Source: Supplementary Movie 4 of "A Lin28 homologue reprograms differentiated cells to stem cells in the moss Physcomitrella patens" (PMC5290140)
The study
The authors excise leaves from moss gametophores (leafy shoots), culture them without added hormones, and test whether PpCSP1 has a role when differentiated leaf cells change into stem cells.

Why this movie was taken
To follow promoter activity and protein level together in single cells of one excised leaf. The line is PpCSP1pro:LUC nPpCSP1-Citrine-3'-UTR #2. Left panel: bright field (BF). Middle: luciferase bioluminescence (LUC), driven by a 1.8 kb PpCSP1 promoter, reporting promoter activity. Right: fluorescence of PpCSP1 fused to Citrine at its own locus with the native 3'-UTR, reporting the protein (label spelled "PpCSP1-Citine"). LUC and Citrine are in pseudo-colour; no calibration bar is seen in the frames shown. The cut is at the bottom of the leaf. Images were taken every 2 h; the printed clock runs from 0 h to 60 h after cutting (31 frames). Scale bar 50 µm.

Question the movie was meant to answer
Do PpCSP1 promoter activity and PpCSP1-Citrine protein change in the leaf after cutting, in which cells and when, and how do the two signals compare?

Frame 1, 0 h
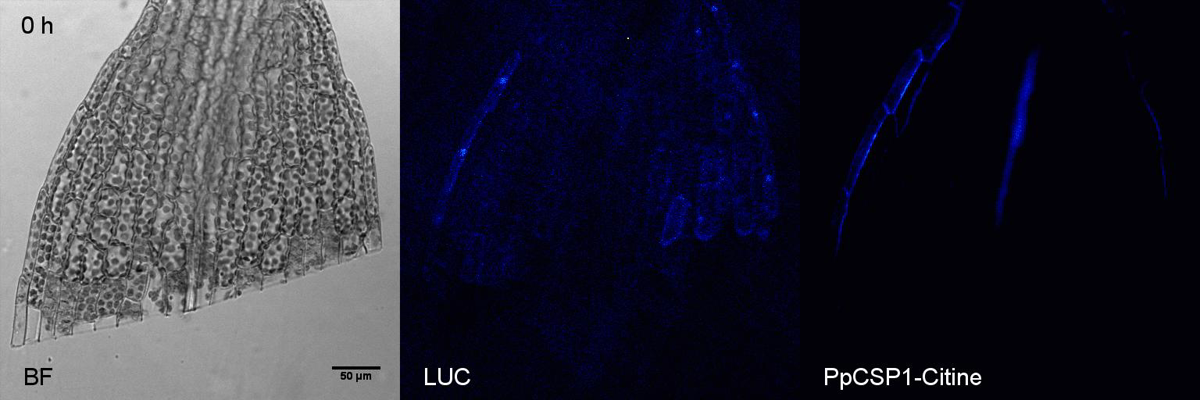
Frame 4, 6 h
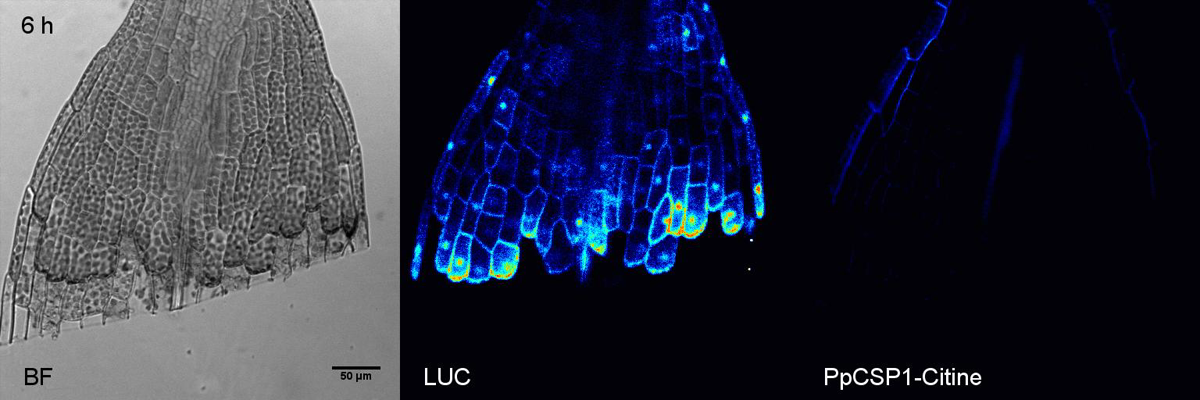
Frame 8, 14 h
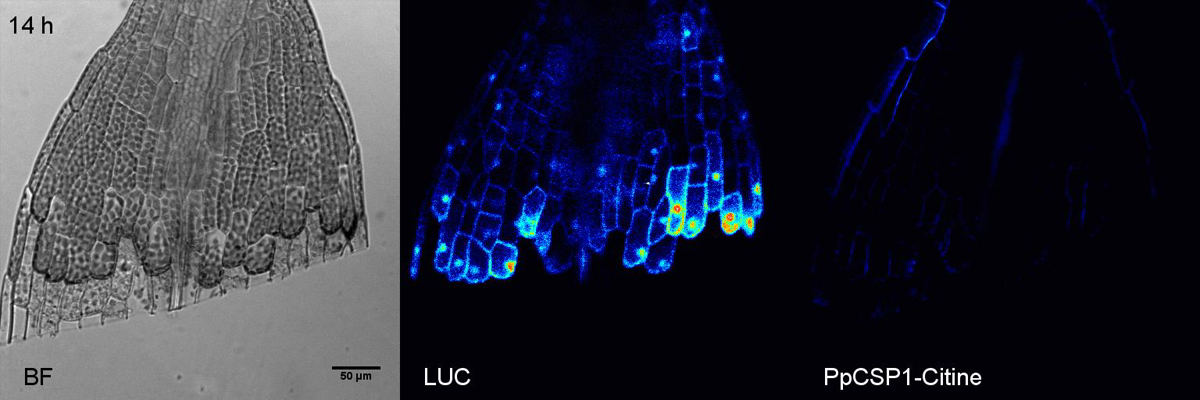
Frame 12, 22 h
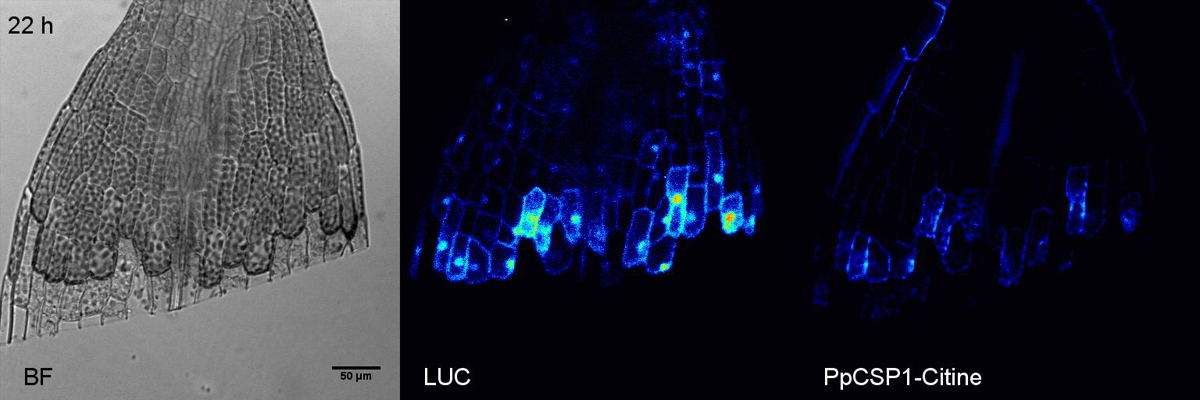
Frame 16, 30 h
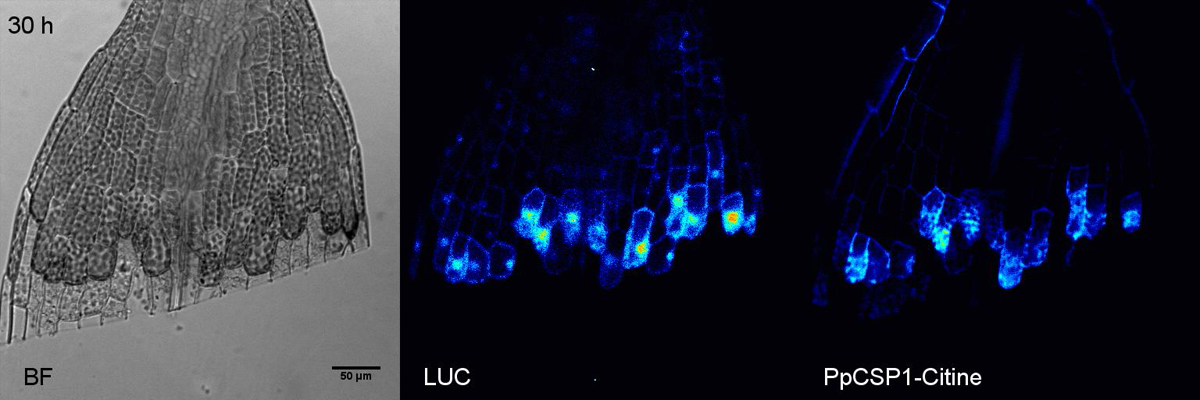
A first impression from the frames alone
The first cell to become a tip-growing stem cell had almost no early promoter signal. Seen: many edge cells become strongly LUC-positive by 6-12 h, but this cell stays almost dark until about 22 h. It shows Citrine outlines by 18-20 h, becomes one of the brightest Citrine cells by 26-30 h and emerges first at about 32 h. Its LUC-bright neighbour never forms a filament. Inference: the early wound burst of the promoter may be separable from, or even opposed to, commitment. Protein level may be set mainly after transcription, or the endogenous locus may use elements missing from the 1.8 kb promoter. Poor luciferin entry or local reporter silencing could give the same picture, and this is one cell.

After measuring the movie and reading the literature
Dimmest early reporter cell still became a filament
In one cut moss leaf, the edge cell with the weakest early gene-switch glow still made normal amounts of the protein and grew into the longest filament; the source paper already plots this cell, and a bright cell began growing at least as early.

Limits first. This is one cell of one leaf, measured from clipped pseudo-colour. The test that would explain it, a constitutive luciferase, is absent from what I read, and luciferase appears in no other movie I opened.

After a moss leaf is cut, edge cells switch on the PpCSP1 promoter reporter within hours. The first reader saw that the cell beside the midrib which makes the longest filament is nearly black early on. That is real: of 15 measured edge cells it has the lowest luciferase at 4-12 h, whatever the box shift or palette inversion, yet Citrine ranks fourth or fifth.

Three parts need correcting. It is not silent: the published scale begins at 5,000 counts, and a small hump, a dip at 14 h and a second rise remain visible. The bright neighbour divides at 36 h and is labelled by the authors as protruding. And it is not clearly first. A bright early cell to its right starts to extend by 30-32 h, at least as early; the dim cell simply lies nearer the cut line.

Across 7 protruding and 8 non-protruding cells, early luciferase does not separate fates (p=0.46). The late/early ratio (p=0.004) and Citrine (p=0.001) do, but late luciferase alone does not (p=0.07), and the ratios overlap. These tests were post hoc. The dim cell's curve resembles three protruding cells (r 0.70-0.80), not the average of the other 14 (r=0.14), which corrects my earlier draft. So an early burst separable from fate is supported in this leaf; an early burst opposed to fate is not.

The paper already holds this. By position, level and shape the cell is number 11, the lowest of seven protruding traces in Fig. 2e, while Citrine traces lie close together. The text reads the smaller variation in protein as post-transcriptional control or stability. The replicate leaves in Supp. Fig. 2 include more dim-early cells that protrude. But in 3 of 3 leaves the first trace to end, a proxy for division, is the cell brightest at 12-14 h, and in one replicate a dim cell ends joint last (read by eye). That meets the reader's own refutation test for a rule.

Why the cell is dim is untested. Its luciferase/Citrine ratio is lowest even late (0.46), as poor substrate or reporter output would give; buffering of protein would look the same. Several dim-early cells flank the midrib, a post hoc hint with exceptions. Nothing here goes beyond the published plots except the order of emergence, and that goes against the headline.

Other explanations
Causes of A's dimness; 1, 2 and 4 can act together.
1. Reporter output scaled down by luciferin supply, ATP or LUC expression (about 40%). For: lowest LUC/Citrine of 15 even at 22-32 h (0.46; lowest at 9 of 9 box shifts). Against: a constant factor does not explain A's high late/early ratio (2.84, rank 1 of 15), though that falls to 1.26, rank 3, with the floor added back; Fig. 2e gives a 1.7-fold rise. Untested without a constitutive LUC.
2. Post-transcriptional control or protein stability (about 40%). For: the authors' proposal; my CVs in protruding cells are 0.49 early LUC, 0.36 late LUC, 0.32 Citrine. Against: late LUC is hardly more variable than Citrine, and rival 1 is not excluded.
3. Elements missing from the 1.8 kb promoter (about 10%). Untested.
4. Position beside the midrib (about 25%, post hoc, by eye). For: A and U, the two dimmest of 15, flank it; so do cells 6 and 7 of Supp. Fig. 2h, the two lowest at 14 h apart from 5, and low-early 6 and 15 of 2e. Against: D and M, also near it, are not dim; 7 and 8 of the replicates are not uniformly low.
5. Early burst opposes commitment (about 3%).
6. Pure display or focus artefact (about 5%). The floor exaggerates the darkness, but the authors' trace for this cell is also the lowest of 7 protruding cells.

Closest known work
PMC5290140 (source, opened) is nearest: same cell, its LUC and Citrine traces and the same inference. Left over: the order of emergence is not discussed, and my check goes against a rule.
PMC6511839 (opened, passages): single-cell transcriptomes of cut-edge cells; several 0 h cells have high PpCSP1 mRNA, highest at 24 h; variation put down to heterogeneity of edge cells. No paired live promoter and protein.
PMC5432521 (opened, passages): reprogramming cells inhibit neighbours; explains unequal fates, no PpCSP1 reporter in the passages read.
PMC12316476 (opening only): STEMIN and chromatin.

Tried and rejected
Early LUC against fate: no separation. Late LUC level alone: not significant. Citrine before LUC in A: no. A as first tip grower: not upheld, R is as early or earlier. A as a scaled copy of the average cell: rejected, r=0.14. Drift, box shifts, palette inversion and display floor: main results unchanged. LUC in Movies 1, 2, 5: none. My first fate labels had M emerging and Nb not; replaced by the authors' classes. Under the first labels late/early gave p=0.04, late LUC p=0.12, early LUC p=0.96, Citrine p=0.0006. Literature on luciferin access in single plant cells: no direct test found.

